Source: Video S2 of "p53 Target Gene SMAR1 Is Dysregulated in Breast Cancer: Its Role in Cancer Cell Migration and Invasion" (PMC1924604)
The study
The authors examine how the SMAR1 gene is regulated and, in cultured cancer cells and mice, test whether changing SMAR1 levels affects cell migration and invasion.

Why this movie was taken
It is one of three time-lapse videos of wound-healing assays in B16F1 mouse melanoma cells: control, SMAR1 stable, and SMAR1 siRNA-treated. This one shows the clone stably transfected to overexpress SMAR1. In the paper's wound assay, a gap is scratched in a confluent cell monolayer with a pipette tip. Imaging is phase contrast, with no fluorescent marker, through a 10x objective, in serum-containing medium at 37°C and 5% CO2. There is a single panel, with cell sheets left and right of the open gap. The methods state one image every 2 min over 10 h; no clock is printed, and whether the file covers all 10 h is unsure. The red bar is unlabelled; the related figure gives its bar as 50 µm, so that value is likely but not confirmed here.

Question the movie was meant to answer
How do B16F1 cells stably expressing SMAR1 move at the wound edges, and does the width of the gap change over time?

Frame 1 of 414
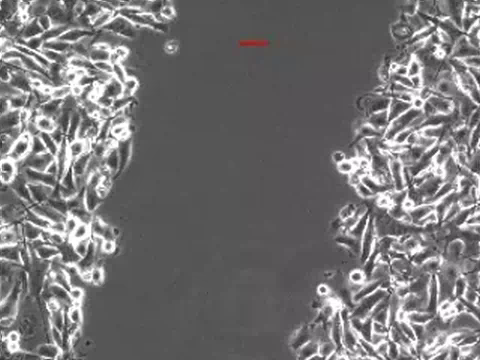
These B16F1 melanoma cells have just lost their neighbours on one side, and the open substrate gives the edge cells a free border to move into. B16F1 cells normally crawl by pushing out thin, actin-driven lamellipodia, gripping the substrate through new adhesions and pulling the rear forward with myosin. As melanoma cells, they usually hold on to one another more loosely than epithelial cells, so a gap can fill by individual crawling as well as by sheet advance. SMAR1 is a nuclear protein that binds matrix-attachment DNA and regulates transcription, so any effect of its overexpression on motility is probably indirect, through genes for adhesion or the cytoskeleton. The movie tests whether these cells advance, but only comparison with the control can assign a difference to SMAR1.

For now the wound is fully open, about seven bar lengths across (roughly 350 µm if the bar is 50 µm), and almost free of cells. Behind both ragged margins, spindle-shaped and polygonal cells are spread and densely packed. Bright, rounded cells sit along the edges, probably loosened by the scratch, although some, including those deeper in the sheet, could be in mitosis. Few edge cells show a broad lamellipodium facing the gap, so directed migration is not yet evident.

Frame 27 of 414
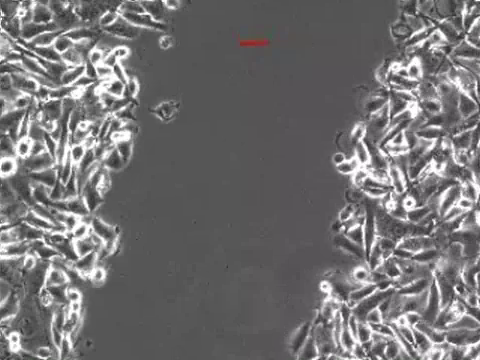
The SMAR1-overexpressing cells are moving within their sheets, but neither sheet has advanced. Each image is held for three frames, so these 26 frames contain only eight new images: about 16 min at the stated 2 min, or about 35 min if the file spans the full 10 h. In that time the spindle-shaped cells behind the left margin shift, bend and change neighbours, while both wound edges stay almost where they were. Actin and myosin are therefore probably active, but the movement has not become a net push into the gap. A few thin, curved membrane fringes reach from the right margin, probably lamellipodia, yet the cell bodies behind them have not followed. Deep in the left sheet, an elongated cell rounds into a bright sphere, probably entering mitosis.

The isolated ragged cell now off the left edge was not a migrating leader: it is absent at first, then appears abruptly without crossing from the margin and stays in place. It probably settled out of the medium after the scratch loosened it; its angular outline and short projections suggest attachment, though damage is possible. So early on, a cell in the gap need not mean wound closure.

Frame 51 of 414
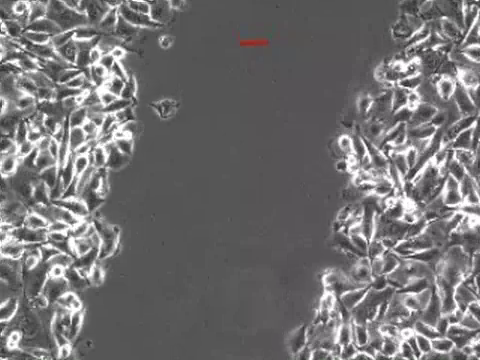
The SMAR1-overexpressing cells are still reshaping without advancing, but they have begun to divide. Over these eight new images (about 16–35 min), both margins keep nearly the same outline and the gap hardly narrows. Deep in the left sheet, the sphere that rounded up earlier elongates and pinches into two within two images, and both daughters have flattened by the end, so they can rebuild adhesions quickly.

On the lower right margin, a bright, rounded cell gradually loses its halo and flattens among its neighbours. With no daughter pair visible there, it is probably re-spreading on new adhesions after being loosened, although exit from an unseen division is possible. Other cells do the reverse: the end of an elongated cell at the mid-right margin becomes rounder and brighter, and a cell deeper in the upper right sheet rounds up, perhaps to enter mitosis or because its adhesion weakened.

Thin membrane fringes persist at the right edge, but the cell bodies do not follow, so protrusion is probably not being converted into stable grip and traction. The isolated cell in the gap also stays put, which supports attachment without crawling. Whether SMAR1 causes this delay still needs the control.

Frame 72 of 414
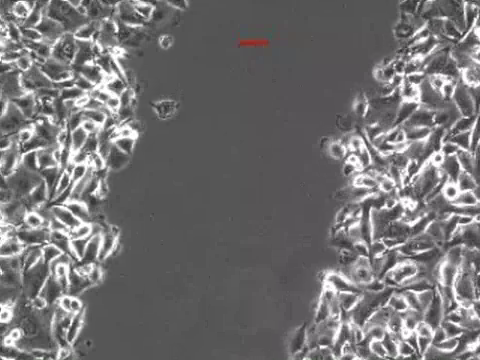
The SMAR1-overexpressing cells are still cycling while their sheets stay put. Over these seven new images (about 14–31 min), the rounded cell in the upper right sheet becomes two lobes and then a close pair. This supports the earlier suggestion of mitosis over weakened adhesion. Two more cells in the right sheet round up, probably for division, as mitotic cells usually dismantle much of their focal adhesion (PMC9106588) and stiffen their actin cortex. Near the lower left margin, two round cells that already lay against each other swing side by side; no new division is needed to explain that pair.

At the mid-right margin, one rounded edge cell shifts about a third of a bar length into the gap (roughly 15 µm if the bar is 50 µm) and extends a thin fringe, probably a lamellipodium. Here protrusion and body movement are coupled, but neighbours do not follow and the left edge holds. Division therefore adds cells without yet closing the wound.

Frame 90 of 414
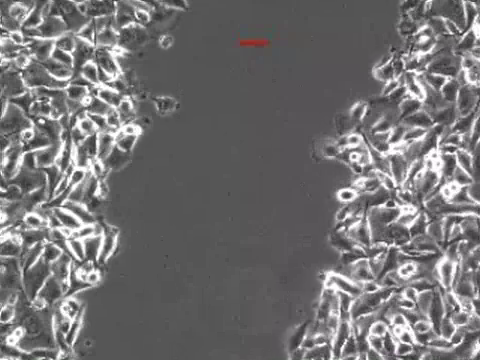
The SMAR1-overexpressing cells keep dividing, so slow closure here cannot simply mean that the culture has stopped cycling. Over these six new images (about 12–26 min), the rounded cell deep in the right sheet splits into a close pair, and another above it also becomes a pair, supporting the earlier guess that they were entering mitosis. Lower in that sheet, an oval cell rounds up and then becomes two-lobed, probably as its cytokinetic ring constricts. At the right margin, another cell contracts into a bright oval without yet dividing; mitotic entry or weakened adhesion could explain it.

Just above it, the edge cell that had begun to advance flattens and widens its thin fringe by about a third of a bar length. This is probably a lamellipodium gaining new adhesions, but the cell body follows only slightly. The left edge and most of the right nearly hold their positions, so protrusion remains local rather than collective.

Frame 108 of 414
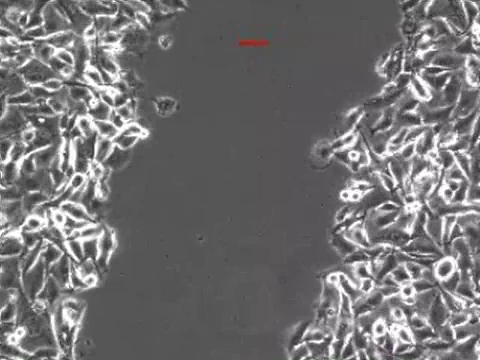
The SMAR1-overexpressing cells complete another round of division at the wound border without turning it into closure. The bright oval cell at the right margin rounds fully, elongates and becomes a close pair within these six new images (about 12–26 min), so its earlier contraction was mitotic entry rather than simple loss of adhesion. Lower in that sheet, the two-lobed cell separates, then both daughters lose their halos and flatten, probably as they rebuild adhesions. Beside them, a large elongated cell shortens into a bright sphere, probably entering mitosis.

The edge cell with the wide fringe moves its body about a quarter of a bar length into that fringe, while its front stays put. The lamellipodium apparently has enough grip to let the body catch up, but not to keep advancing. Across the gap, one left-edge cell extends a short tip. The gap width is otherwise almost unchanged: adhesion and re-spreading work, yet persistent forward crawling remains rare.

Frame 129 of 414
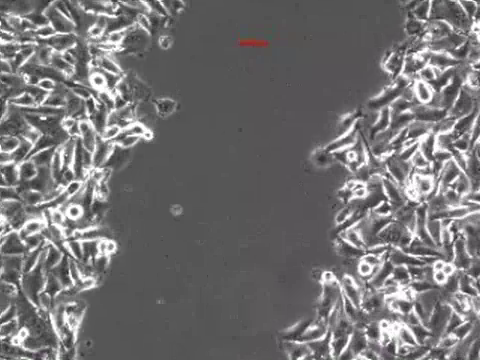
One SMAR1-overexpressing cell has gone through an abnormal division: the large sphere deep in the right sheet stays rounded for most of these seven new images (about 14–31 min), then resolves into three rounded lobes within the last two. This probably reflects a multipolar spindle, from extra centrosomes or an earlier failed cytokinesis, which would also fit its unusual size; multipolar mitosis is well described in tetraploid cells (PMC3208627). Such divisions are common in cancer lines, so SMAR1 need not be involved.

The daughters at the right margin flatten and regain ragged edges as they re-spread, while several cells on both sides round up, and a left-edge cell becomes two-lobed, probably dividing.

The upper left margin does make a small gain: edge cells there spread a broad, thin sheet of membrane, probably a lamellipodium, until it meets the short process of the isolated cell. The contact forms because the sheet reaches out; the isolated cell itself does not move. Elsewhere the attached margins barely advance, apart from a slender protrusion at the lower right.

A round body crosses much of the gap by about five bar lengths in four images, far too fast for crawling. Smaller specks drift the same way, so medium flow is probably carrying a detached cell or fragment.

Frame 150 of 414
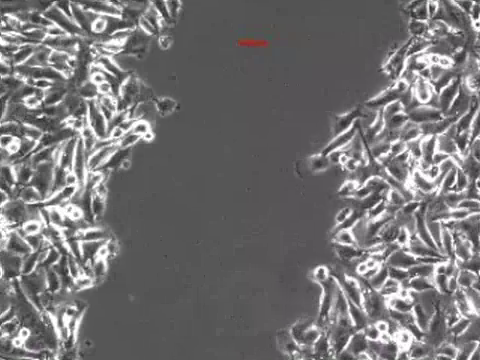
The SMAR1-overexpressing cells complete several divisions over these seven new images (about 14–31 min), while the gap barely narrows. Rounded cells in both sheets resolve into close pairs, including one behind the lower right margin that shows two lobes within two or three images. The three lobes from the abnormal division lose their halos and flatten late in the interval, so the products can still rebuild adhesions; whether each is a complete cell, and survives, remains unclear.

At the mid-right margin, the leading cell pushes its thin fringe nearly half a bar length farther into the gap, but its body scarcely moves. Its lamellipodium has therefore resumed extending after the earlier stall, probably ahead of traction. Lower down, a rounded cell tip shifts about a quarter bar length, and the slender protrusion gives way to a broader front without clear advance.

The drifting body reaches the left margin within three or four images and then stays put, probably caught on the attached cells.

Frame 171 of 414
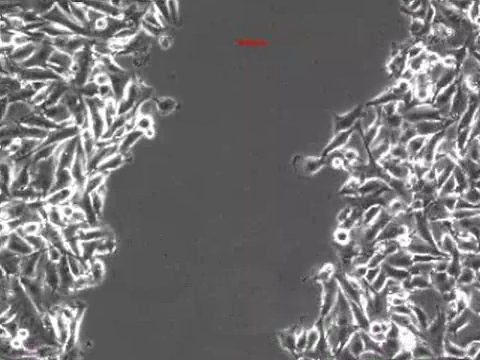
The SMAR1-overexpressing cells run through mitotic rounding and re-spreading at the wound edge itself, yet the gap stays almost as wide over these seven new images (about 14–31 min). On the lower right margin, the round cell noted earlier as a shifting "tip" becomes two-lobed within three or four images, so it was probably a dividing cell. By the end, the pair loses its roundness and sends short projections toward the gap. The close pair behind it flattens into angular cells, probably as new adhesions form. Higher on the margin, an angular edge cell becomes a sphere within about three images and stays round, which suggests mitotic entry.

The mid-right leader moves its body about a third of a bar length into its fringe while the front barely advances. This again suggests alternating extension and traction, now with the body catching up. Its neighbours do not follow, and the left edge holds.

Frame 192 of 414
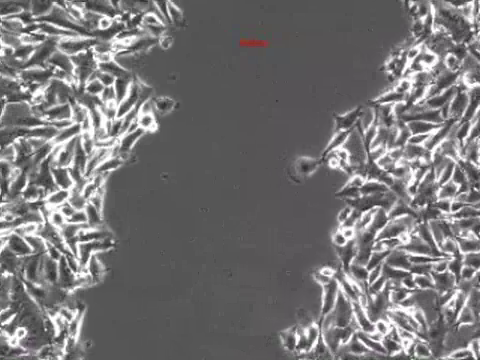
The SMAR1-overexpressing cells turn another rounded edge cell into two without gaining ground. The sphere on the lower right margin becomes two-lobed within two images and then a close pair, so its rounding was indeed mitotic entry. The daughters lie at an angle to the border and stay round through the rest of these seven new images (about 14–31 min), so they have not yet rebuilt enough adhesion to crawl.

The older daughters lower on that margin flatten, but their short projections toward the gap shorten rather than lead them forward, probably because the new contacts are weak.

The mid-right leader draws its body into a compact, rounder shape, with a thin fringe fanned around its front and a narrow tail still tied to its neighbours. Its front gains very little, so adhesion at the tail may be holding it back, or its traction may be too weak. The left edge again holds, and the gap remains wide open.

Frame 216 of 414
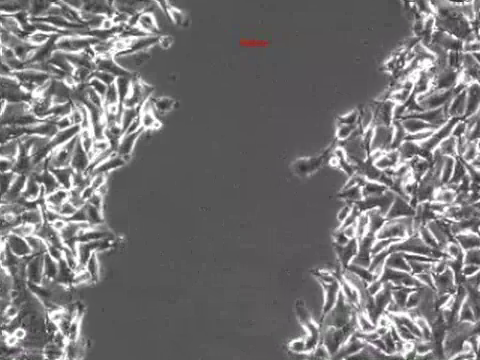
The SMAR1-overexpressing edge cells are rebuilding contacts and changing shape, but they gain almost no ground over these eight new images (about 16–35 min). The round daughters on the lower right margin lose their halos within about four images and become narrow, flattened cells packed against their neighbours. Their spreading therefore recovers without adding forward crawling.

The mid-right leader loses much of its fanned fringe, and its compact body lengthens back along the tail while its front holds or slips slightly. The lamellipodium was probably not stabilised by enough adhesion, and the persistent rear attachment may favour stretching over advance. At the bottom of that margin, the ragged edge cells pull in by about a third of a bar length and curl, while one extends a finger along the border, so local protrusion is offset by retraction. At the top of the left margin, a slender cell stretches until its tip meets a small round body that has lain in the gap since early on, a local reach rather than a sheet advance.

A small particle crosses to the left margin at about a bar length per new image, again probably carried by medium flow. Both attached sheets otherwise hold their positions.

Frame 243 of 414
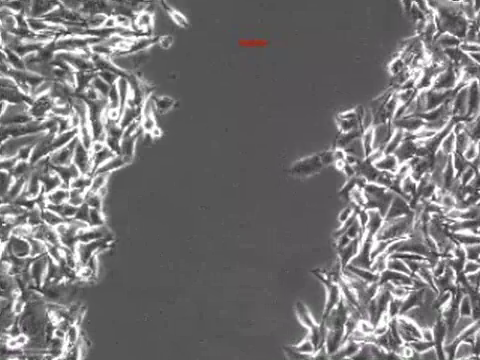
The SMAR1-overexpressing cells keep remodelling their edges, but the gap stays about as wide over these nine new images (about 18–39 min). The mid-right leader loses most of its remaining fan and stretches into a narrow spindle, its tip holding position and its rear still joined to the sheet. Its protrusion has probably lost breadth without the tail letting go, which fits the earlier idea that rear attachment resists advance.

Just below it, an angular edge cell contracts within about four images into a bright mass and stays that way. Its lumpy outline differs from the smooth spheres that divided earlier, so cortical blebbing, possibly with cell death, is as plausible as mitotic entry.

At the bottom of that margin, the curled cell flattens and sends a short pointed process toward the gap, recovering part of its recent retraction. The left edge cells change shape but gain no clear ground, so recovery of spreading remains local.

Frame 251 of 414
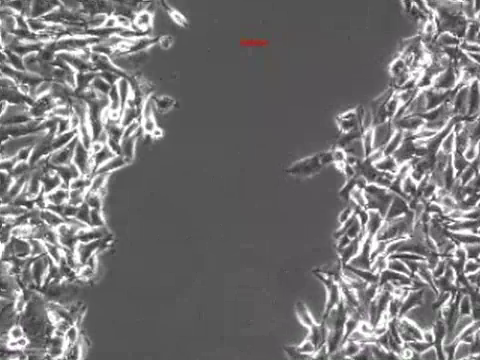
The SMAR1-overexpressing cells make only small local adjustments over these 8 frames, which hold just two new images (about 4–9 min), and the gap stays about as wide. The mid-right leader draws its blunt front into a sharper point that gains only a small fraction of a bar length, while its rear stays joined to the sheet. The small ring-shaped body at that junction is still there; it has sat against the leader's base since before the first edge divisions and has neither spread nor divided, so it is probably a quiescent rounded cell or fragment. Protrusion therefore continues along a narrow axis without freeing the leader to crawl.

The lumpy mass below it neither smooths into a sphere nor splits, so this short interval does not settle whether it is blebbing, dying or preparing to divide. Near the lower left margin, a third rounded lobe joins two adjoining round cells within a single image, directly below a thin cell process; a neighbour's body has probably slid or rounded up beside them, because the pair itself stays in place underneath. Above them, a round-outlined cell becomes more angular as its bright rim weakens, consistent with re-spreading.

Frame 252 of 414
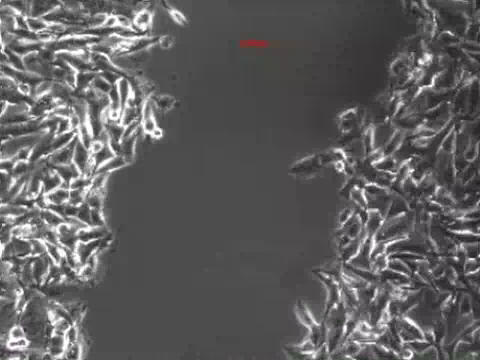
The SMAR1-overexpressing cells do not visibly change their behaviour in this single step (one new image, about 2–4 min). The bright rims weaken across almost the whole right sheet at once, and the empty substrate beside it darkens too, while the left sheet keeps its contrast. This is uneven illumination or phase contrast, perhaps from something passing through the light path, so it should not be read as cells flattening, dying or detaching together. Re-spreading after division took several images and happened cell by cell.

Both margins keep their outlines, and the mid-right leader remains a narrow spindle joined to the sheet. Its tip seems slightly shorter, but its thin fringe is now too faint to call this retraction. The small ring-shaped body at its rear junction remains distinct, so the leader's attachment there looks unchanged. The gap remains wide open.

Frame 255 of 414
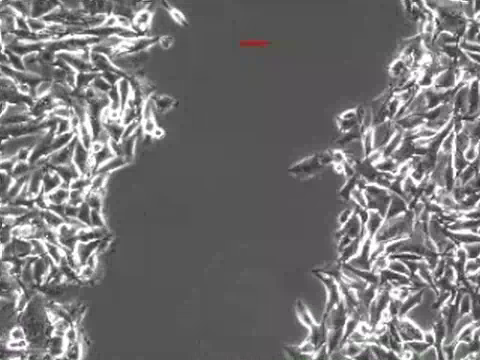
The SMAR1-overexpressing cells in the right sheet are still spread, attached and in their places. Their bright rims all return together in the next image: the three dimmed frames are one image held, so darkening and recovery took only one step each (about 2–4 min). Cells could not detach and re-spread in unison that quickly, so this strengthens the optical explanation for the dimming, and the stillness of the dimmed frames does not show that the cells paused.

With contrast back, the mid-right leader is still a pointed spindle with a faint fringe along its side. Its tip is where it was, so the slight shortening I suggested was not a retraction. The small ring-shaped body persists at its rear, which remains joined to the sheet, so the tail has not released. Neither margin has gained ground, and the gap stays wide open.

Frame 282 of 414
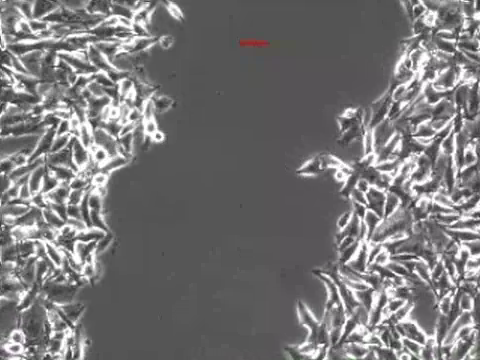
The mid-right leader is now losing ground rather than simply stalling. Over these nine new images (about 18–39 min), its tip slips back gradually by about a quarter of a bar length, and its rear becomes a bright, arched strand still joined to the sheet. Contractility along the cell, probably myosin-driven, seems to be outpulling weak front adhesions while the tail holds, which strengthens the tethering idea. The ring-shaped body stays beside this strand, unchanged.

The lumpy mass below loses its bright lumps within the first few images and flattens into angular outlines, so it was recovering from contraction rather than dying. Just above the leader, a curled edge cell loses much of its bright rim and flattens, probably re-spreading, but gains little ground. At the left margin, two cells become bright spheres near the end, probably entering mitosis, although neither has divided.

Behind the lower right margin, a smooth-edged, apparently cell-free hole between the cells more than doubles in area. The sheet is therefore loosening internally, perhaps by contraction or weak adhesion, instead of feeding cells forward. Both borders otherwise hold, so the gap is not closing.

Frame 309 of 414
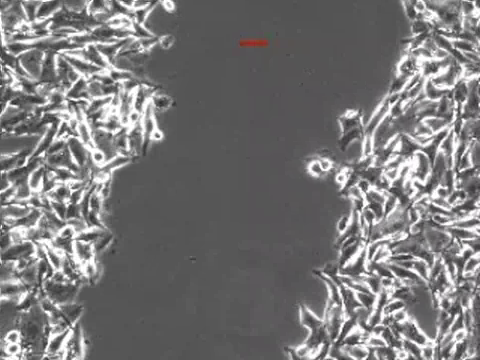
The mid-right leader stops being a crawling cell and rounds up. Its pointed front collapses mostly within about three images (about 6–13 min) of the nine in this interval, ending about a third of a bar length back, and the cell then holds as a bright, compact body. Front adhesions have probably been dismantled while the actin cortex contracts, as in mitotic entry. The arched strand behind it draws into a second, smaller lobe. These unequal lobes could be a cell dividing or a rounded body with its retracted tail, and detachment or death also remains possible. My earlier tug-of-war explanation for its slipping tip is now less secure, because that retreat may have been the start of this rounding.

At the top of the left margin, an elongated edge cell also contracts into a bright sphere late in the interval. The spheres lower on that margin have not clearly divided. With edge cells rounding and neighbours not replacing them, the gap stays wide open, and the hole behind the lower right margin keeps widening.

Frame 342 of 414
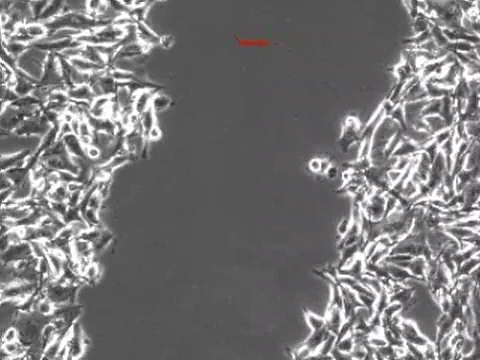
The former mid-right leader does not resume crawling; it shrinks and breaks up into rounded parts over these eleven new images (about 22–48 min). Its two lobes first become more equal, as in division, but by the end one is a small bright sphere and the other a dimmer, smaller lobe, with a dark round body behind them that was distinct within about two images. Unequal, shrinking parts that do not re-spread now favour fragmentation or death over normal division, though neither is proven. The link to the sheet is no longer clear, so the tether may finally have failed, too late to help migration.

Just above, the angular edge cell I thought was re-spreading instead contracts, and its upper end rounds and brightens. The cells just below the leader, which had flattened, turn ragged and granular, fitting blebbing or damage. At the left margin, the upper of the two spheres stays round, while the lower one flattens again without dividing, so rounding there was not always a step toward two daughters. The hole behind the lower right margin grows further. Both borders otherwise barely move, and the gap remains wide open.

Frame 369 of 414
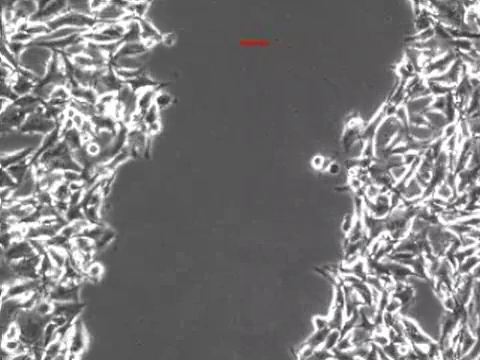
The former mid-right leader has stopped contributing to repair: its rounded parts neither re-spread nor separate over these nine new images (about 18–39 min). The dim middle lobe shrinks between the bright sphere and the dark body, which fits a dying or fragmenting cell better than daughters rebuilding adhesions. Any apparent shift of this cluster matches a slight drift of the whole field, so it is not migration.

At the margin behind it, the long-lived ring-shaped body loses its clean outline and the cells around it break into small, bright beads, which suggests blebbing rather than mitosis. A thin process beside them lengthens slightly into the gap, but no cell body follows. At the bottom of that margin, a pointed cell steadily pulls its tip back by nearly half a bar length, as contraction outweighs its grip.

Other cells still round up, one inside the right sheet and another at the lower left margin, perhaps for mitosis; neither clearly divides. A second smooth, cell-free hole becomes clear inside the upper left sheet while the one at the lower right keeps growing. Both sheets are therefore pulling apart internally, local protrusions are offset by retraction, and the gap stays wide open.

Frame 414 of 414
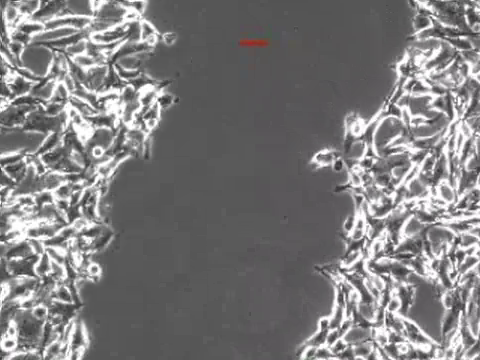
The former mid-right leader is recovering rather than dying, at least in part. Over these fifteen or so new images (about 30–66 min), its bright sphere turns ragged and then angular, with pointed projections toward the gap, probably as new adhesions form. My reading of fragmentation or death was therefore too strong: a daughter re-spreading after unequal division, or a rounded cell recovering, now fits better. The dark body beside it stays compact, so it may be a dead cell or fragment.

Just above, the contracting edge cell's upper end becomes a bright sphere, perhaps entering mitosis. At the left margin, the upper sphere is still round and undivided; it has now outlasted the earlier divisions several-fold, so mitotic arrest or a dying cell is more likely than normal division. The thin process below the leader still brings no cell body forward.

The holes inside both sheets keep enlarging, the upper left one about doubling, so cells open space behind the margins as readily as they enter the wound. Both borders end close to where they were, so these SMAR1-overexpressing cells divide, re-spread and protrude without sustained migration into the wound. Linking that to SMAR1 needs the control. Because each image is held for three frames, the file holds about 138 images, which is some 4.6 h at 2 min each; my time ranges run from that to the full 10 h.

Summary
Scratching removes neighbours and gives these SMAR1-overexpressing melanoma cells a free border. Closure would require lamellipodia to extend, grip and draw cell bodies forward, but here those steps rarely stay coupled. Each image is held for three frames, so the file has about 138 images: 4.6 h at the stated 2 min each, or 4.4 min each if it spans 10 h. Cells divide from frame 30 onward (0.3–0.7 h) and the daughters re-spread, so cycling and adhesion persist. From rounding to two lobes takes about six to eight images; in HeLa cells mitosis to anaphase takes about 50 min (PMC3180452), which weakly favours the longer interval. At the upper left, a thin lamellipodium advances about half a bar length and meets the isolated cell by frame 126 (1.4–3.0 h). The mid-right leader reaches about one and a half bar lengths into the gap by frame 186 (2.0–4.5 h) and holds there until about frame 258, still joined to its sheet. It then retreats and rounds by 309 (3.4–7.4 h) and partly re-spreads by 414. Meanwhile much of the right margin slips back by about half a bar length and holes open inside both sheets.

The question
The movie answers clearly how this field behaves, but only partly what that means for SMAR1. Edge cells protrude, round up, divide and retract, with brief, local advances and no sustained collective migration. The mean gap narrows by only about 6% by frame 150 (7.6 to 7.1 bar lengths), stays there to frame 255, then widens almost back to its start by 414 (7.5). It ends narrower beside the leader and the upper left margin, but wider along the upper and lower right. In the study's control movie, over the same number of images, the gap loses nearly half its width (about 2.8 bar lengths), and the SMAR1 siRNA field loses about as much (2.6). Poor closure is therefore not what these cells do by default, which fits reduced migration under SMAR1 overexpression. It is still one field per condition, with different starting gaps, and shows no mechanism; the siRNA field closes no farther in distance than the control.

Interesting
First, both sheets open smooth-edged, cell-free holes bordered by thin strands, most clearly in frame 414; the lower right one grows about fivefold from frame 255. Contractility may exceed adhesion, or crowding, cell loss or medium ageing may contribute. I am confident of the holes, not the cause. Imaging actin and paxillin, traction-force microscopy and mild myosin inhibition in control and SMAR1 cells would test this.

Second, the leader extends while joined behind, then rounds and later re-spreads. Failed tail release could limit migration, but mitosis could explain the rounding; I have low confidence in either. Labelled histones and adhesion proteins would separate division from detachment, and laser-cutting the tail would test tethering.

Third, an unusually large sphere yields three lobes near frame 129, which later flatten. A multipolar division of a polyploid cell is likely, though phase contrast shows no spindle. Live tubulin, centrosome and DNA markers could confirm it; comparing its frequency with control would test any SMAR1 link.

